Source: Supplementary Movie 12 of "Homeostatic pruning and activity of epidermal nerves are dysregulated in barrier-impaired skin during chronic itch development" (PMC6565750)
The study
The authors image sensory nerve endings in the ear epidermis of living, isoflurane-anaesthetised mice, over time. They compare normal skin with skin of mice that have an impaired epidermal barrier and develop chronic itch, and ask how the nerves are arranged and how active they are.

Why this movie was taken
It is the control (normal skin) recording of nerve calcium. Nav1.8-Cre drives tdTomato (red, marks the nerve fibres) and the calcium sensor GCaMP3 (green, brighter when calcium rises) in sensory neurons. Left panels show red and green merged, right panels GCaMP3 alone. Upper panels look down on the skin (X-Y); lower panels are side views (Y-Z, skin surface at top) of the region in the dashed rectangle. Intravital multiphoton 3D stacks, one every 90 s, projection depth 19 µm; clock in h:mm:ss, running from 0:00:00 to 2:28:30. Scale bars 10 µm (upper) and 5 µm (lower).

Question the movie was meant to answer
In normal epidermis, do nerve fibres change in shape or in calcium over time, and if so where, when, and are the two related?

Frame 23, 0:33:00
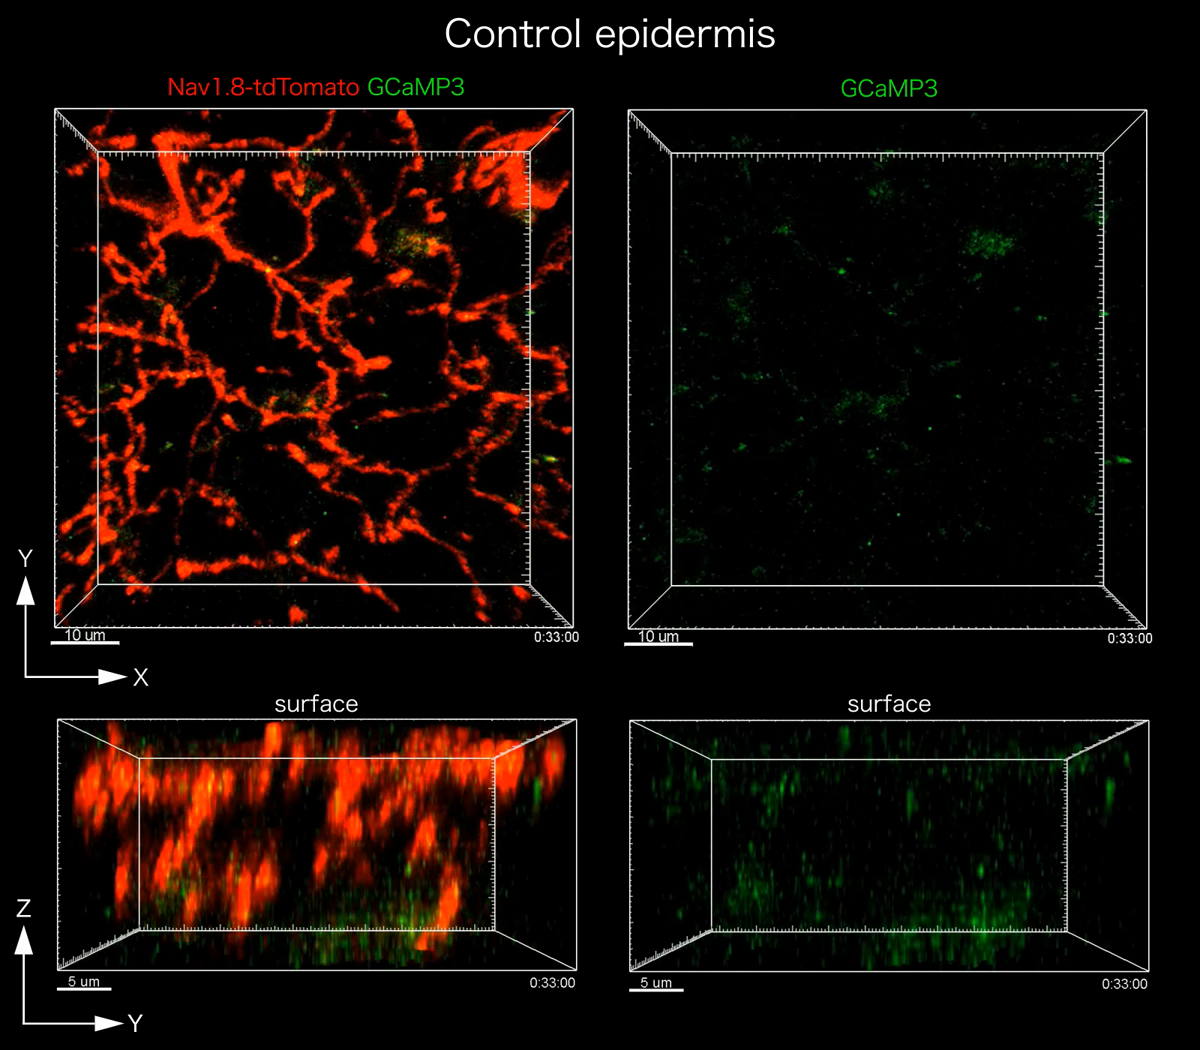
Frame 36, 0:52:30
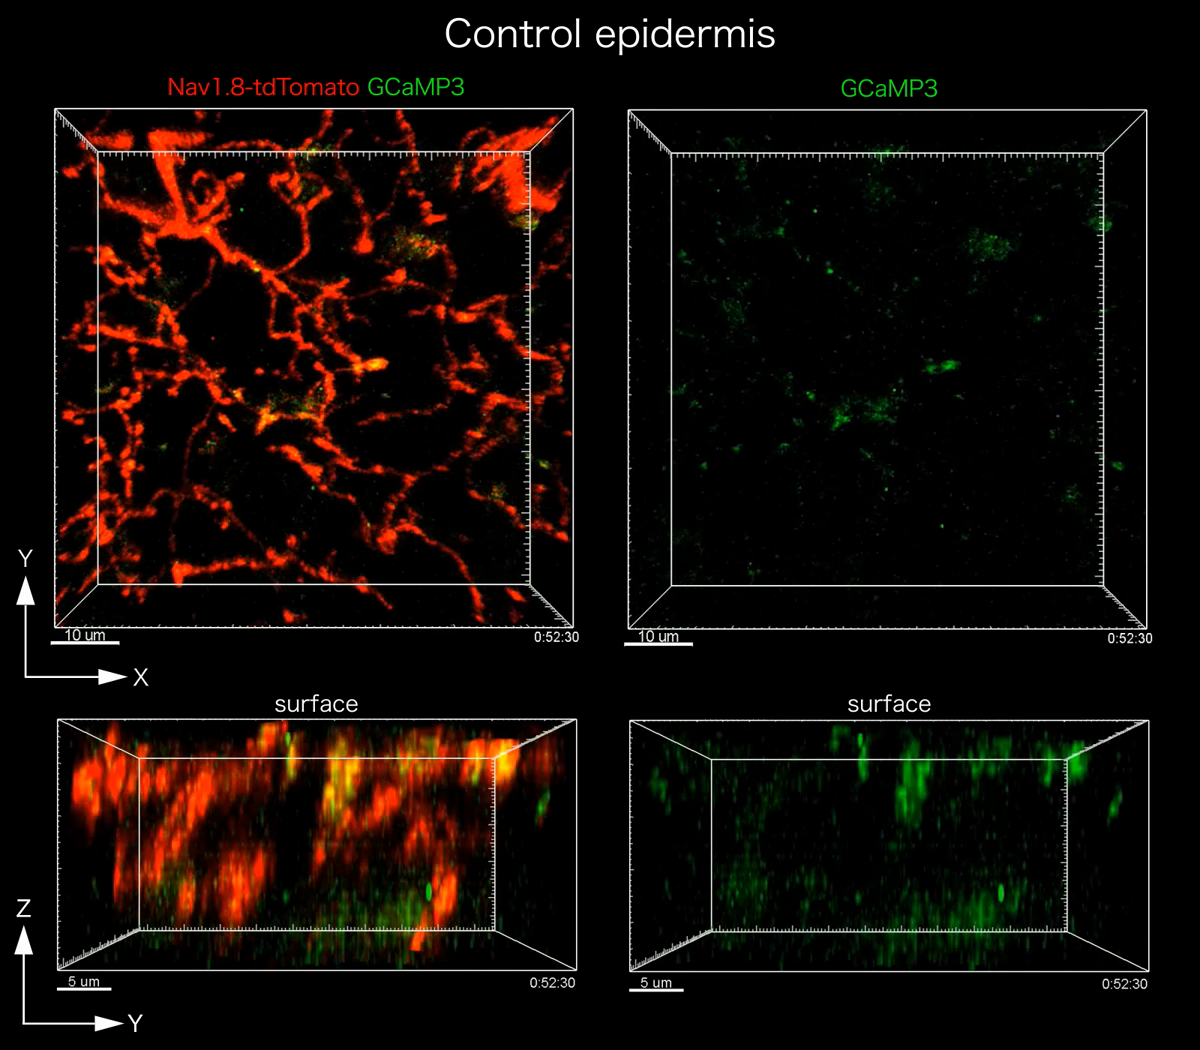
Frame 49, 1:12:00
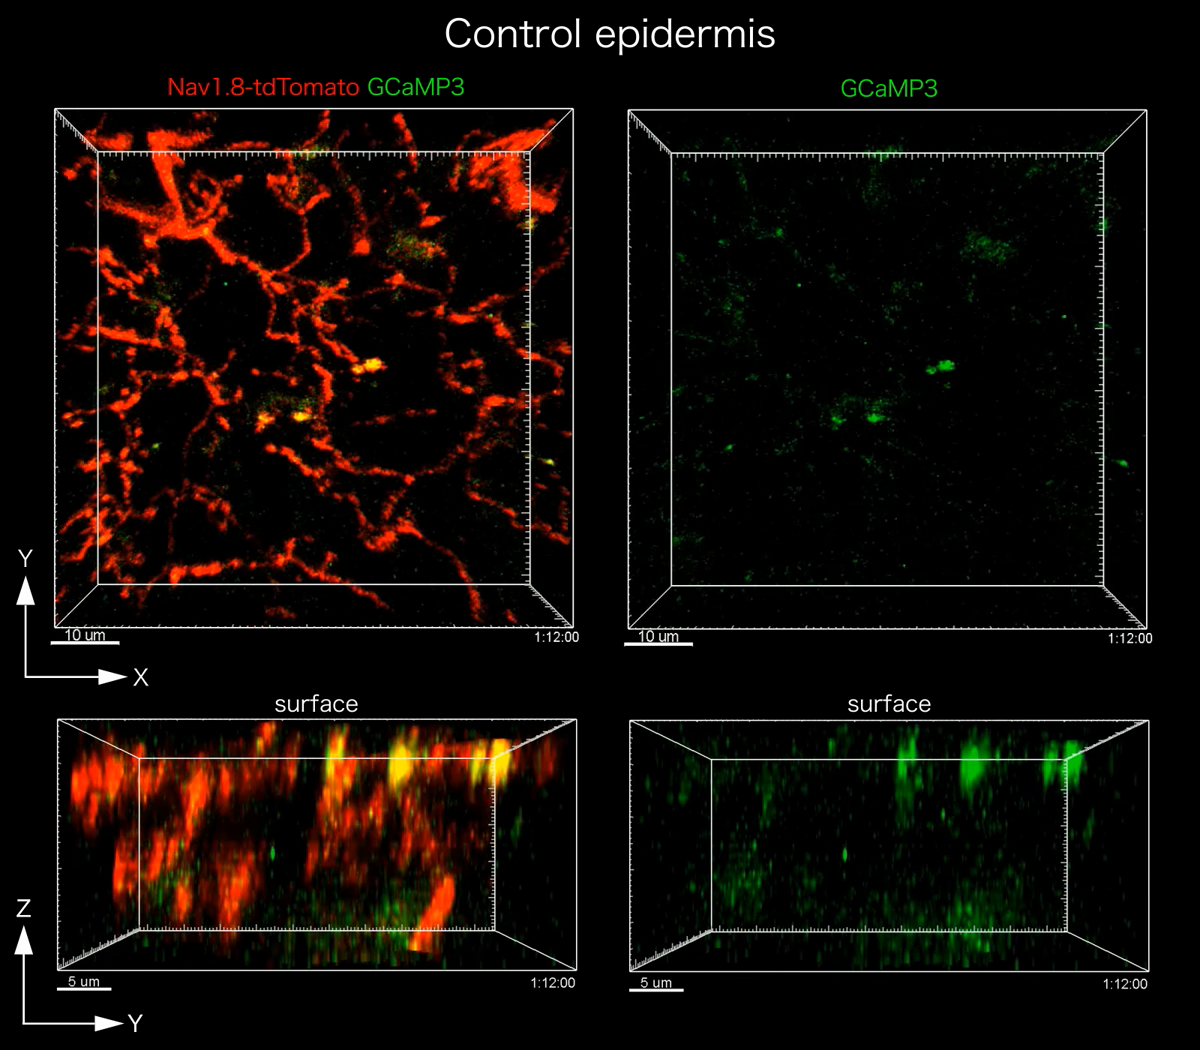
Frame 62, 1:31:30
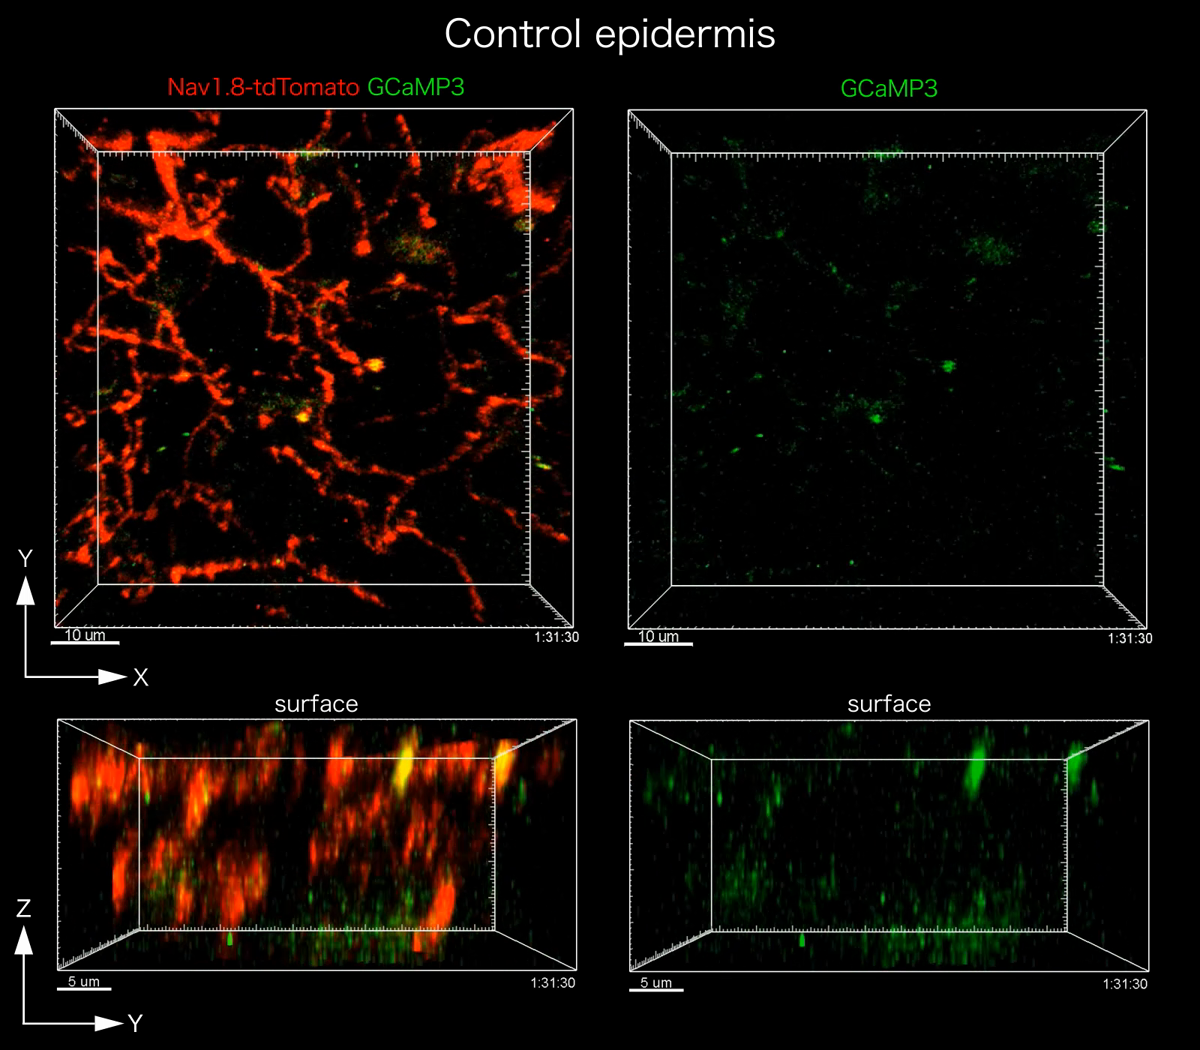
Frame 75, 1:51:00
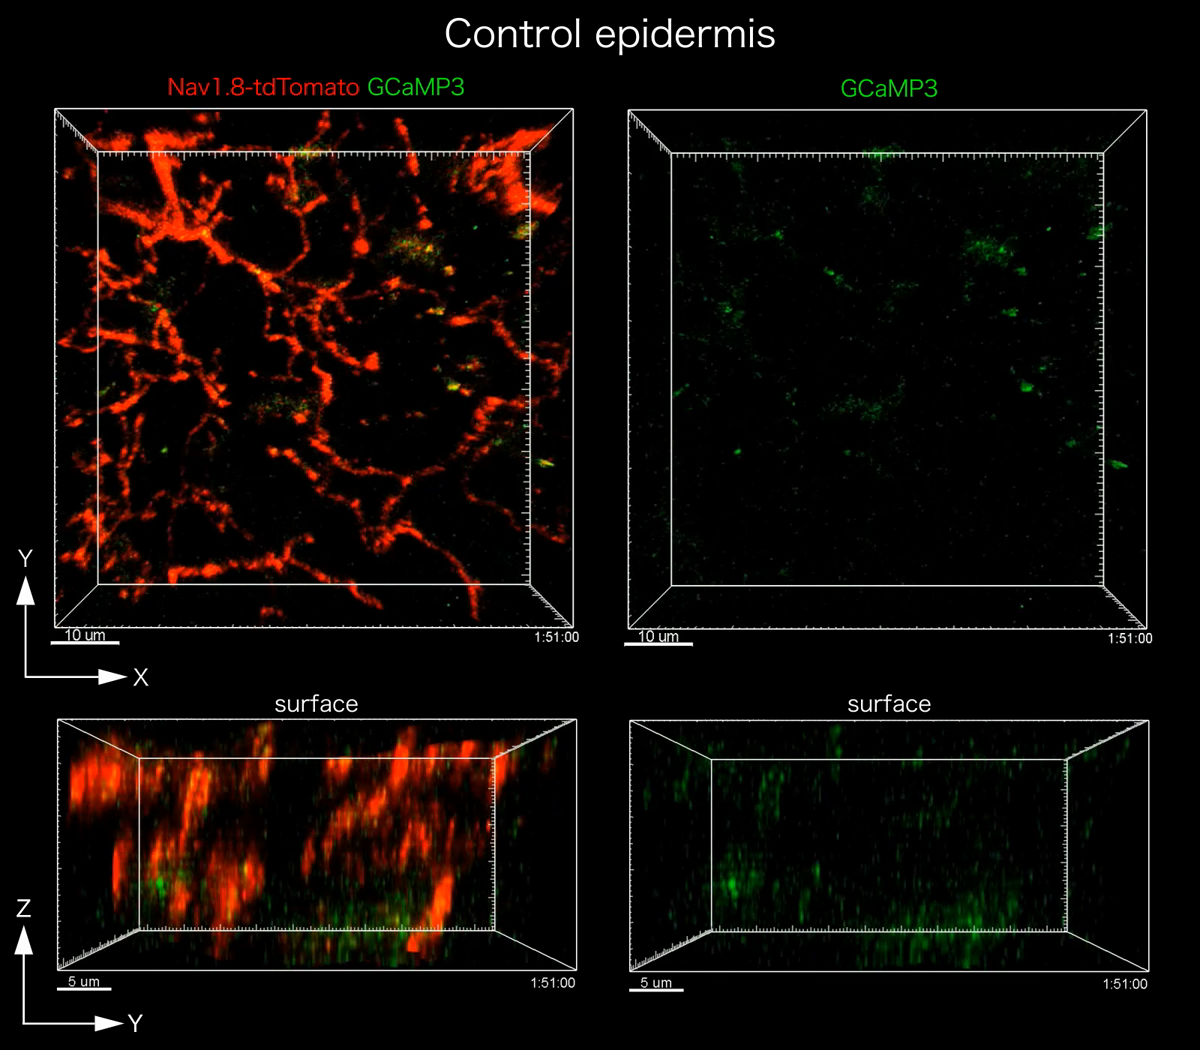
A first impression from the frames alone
Long local calcium rise comes before superficial nerve tips bead and are lost in normal skin. Seen: GCaMP3 is near background at 0:49:30 and up in these tips at 0:51:00, then stays high for up to about 55 min. The short branch beads by about 1:03, the blunt end rounds up by about 1:18-1:21, and the pieces later lose tdTomato. Equally bright neighbouring fibres stay dim, so bleed-through is unlikely. Known: in cultured severed axons, calcium rises before fragmentation and activates calpains. Inference: this is physiological pruning of intact endings, with calcium as an early step. It lasts far longer than ordinary sensory firing would explain.

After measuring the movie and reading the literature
Calcium rises in skin nerve tips being pruned
In normal mouse skin, several neighbouring nerve tips light up with calcium together for about 15 to 50 minutes, break into pieces and disappear, which is what the authors made this movie to show and already plot.

The order 'calcium first, breakage later' holds in only 1 of 2 pruned control branches, and no drug or fast-imaging test can be run on a movie. What is solid is the calcium rise itself, and that is the paper's own result.

In normal ear epidermis, a cluster of superficial nerve endings that had been calcium-quiet lit up together. Five of six sites crossed threshold at frame 35 (0:51:00) and the sixth one stack later; green rose roughly nine- to twelvefold in display units and stayed up for about 17 to 50 minutes. Bright red fibres alongside stayed dim, the field was still and total green did not jump, so bleed-through, drift and display changes are poor explanations.

The lit pieces then came apart. The central neck was continuous until frame 38 and had a lasting gap from frame 39, six minutes after the rise. The blunt knob parted from its base around frame 61. The knob, left piece and third tip lost most of their red label by the end, far more than bleaching explains.

Other evidence goes against a simple sequence. Two thin links of the same cluster were already failing before the rise, and the stalk junction dipped just as calcium rose. In the second pruned branch, both thin strands had lost about half their red label by the time calcium rose at frames 65-69, while dim surviving fibres kept a median of 0.99. It then beaded with calcium high. One surviving trunk slowly gained green without being lost. A mutant branch in Movie 13 lit up one stack, three minutes, before its weakest point halved, but that is diseased skin.

So a cut hidden in depth, or a membrane breach, fits as well as calcium acting first. 'Early step in pruning an intact ending' stays an inference, and calpain is untested.

The paper reports and plots the finding. Its caption names local calcium increases in pruned endings; the Results say they always accompany pruning and, in control skin, stay within the parts pruned away. Figure 5a-c shows this very event and draws both branches; Figure 5g-j and Supplementary Figure 5 count such events in several mice. The authors mark pruning from calcium onset and say their time resolution cannot settle the order or exclude membrane disruption. Calcium before fragmentation is known in cut cultured sensory axons, and local calcium as a pruning signal in fly dendrites.

What remains is a six-minute lag in one branch, contradicted by its neighbour.

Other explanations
These two are alternative causes within the main explanation:
1. Calcium enters because membrane or axon was already breached or cut, unseen. About 0.55. For: second branch loses red first; thin links already failing; stalk dip at frames 34-35; the Discussion does not exclude it. Against: the thick central neck is intact until frame 38.
2. Calcium entry precedes and drives severing of an intact ending. About 0.3. For: 6-min lag at the central neck; 3-min lag in the Spade branch. Against: 1 of 2 control branches; slow stacks; projected, saturated display.
Separate rivals:
3. Ordinary sensory firing, about 0.03: lasts tens of minutes and is confined to pieces that are lost.
4. Bleed-through, autofluorescence or focus, about 0.03: bright neighbours stay dim, no field-wide jump. A steady diffuse green patch beside the branch adds background.
5. Light injury from imaging, about 0.1 as a contributor: not testable here.

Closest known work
Nearest, opened: PMC6565750, the source, same event plotted; it calls rise and pruning concurrent and leaves order open. What is left as new: only a lag at one control branch, contradicted by the second.
PMC8973397 (opened, passages): late calcium rise precedes fragmentation in cut cultured mouse sensory axons; in vitro, after axotomy.
PMC11267989 (opened, passages; review): compartmentalised calcium transients induce fly dendrite pruning, with calpains and caspases, citing Kanamori et al. 2013 (not opened).
PMC8612704 (abstract opening only): live imaging of events after SARM1 activation in cultured mouse sensory neurons.
PMC9856751 (abstract opening only): mechanical tearing severs fly dendrites.

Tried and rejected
Census of 110 red peaks: event and lost 5, event and kept 4, no event and lost 17, no event and kept 84. This does not support 'calcium accompanies every loss', but is not a fair test: many losses are at field edges, or may be retraction or drift, and two 'kept' sites belong to the blunt ending, lost late. 
Bottleneck connectivity of the second branch: rejected, reads zero on a surviving thin fibre; replaced by strand intensity.
Side-panel depth profile: crop overlaps the panel above, not relied on; depth judged by eye.
Not possible here: blocking calcium or calpain, faster stacks, tracing depth in raw data.

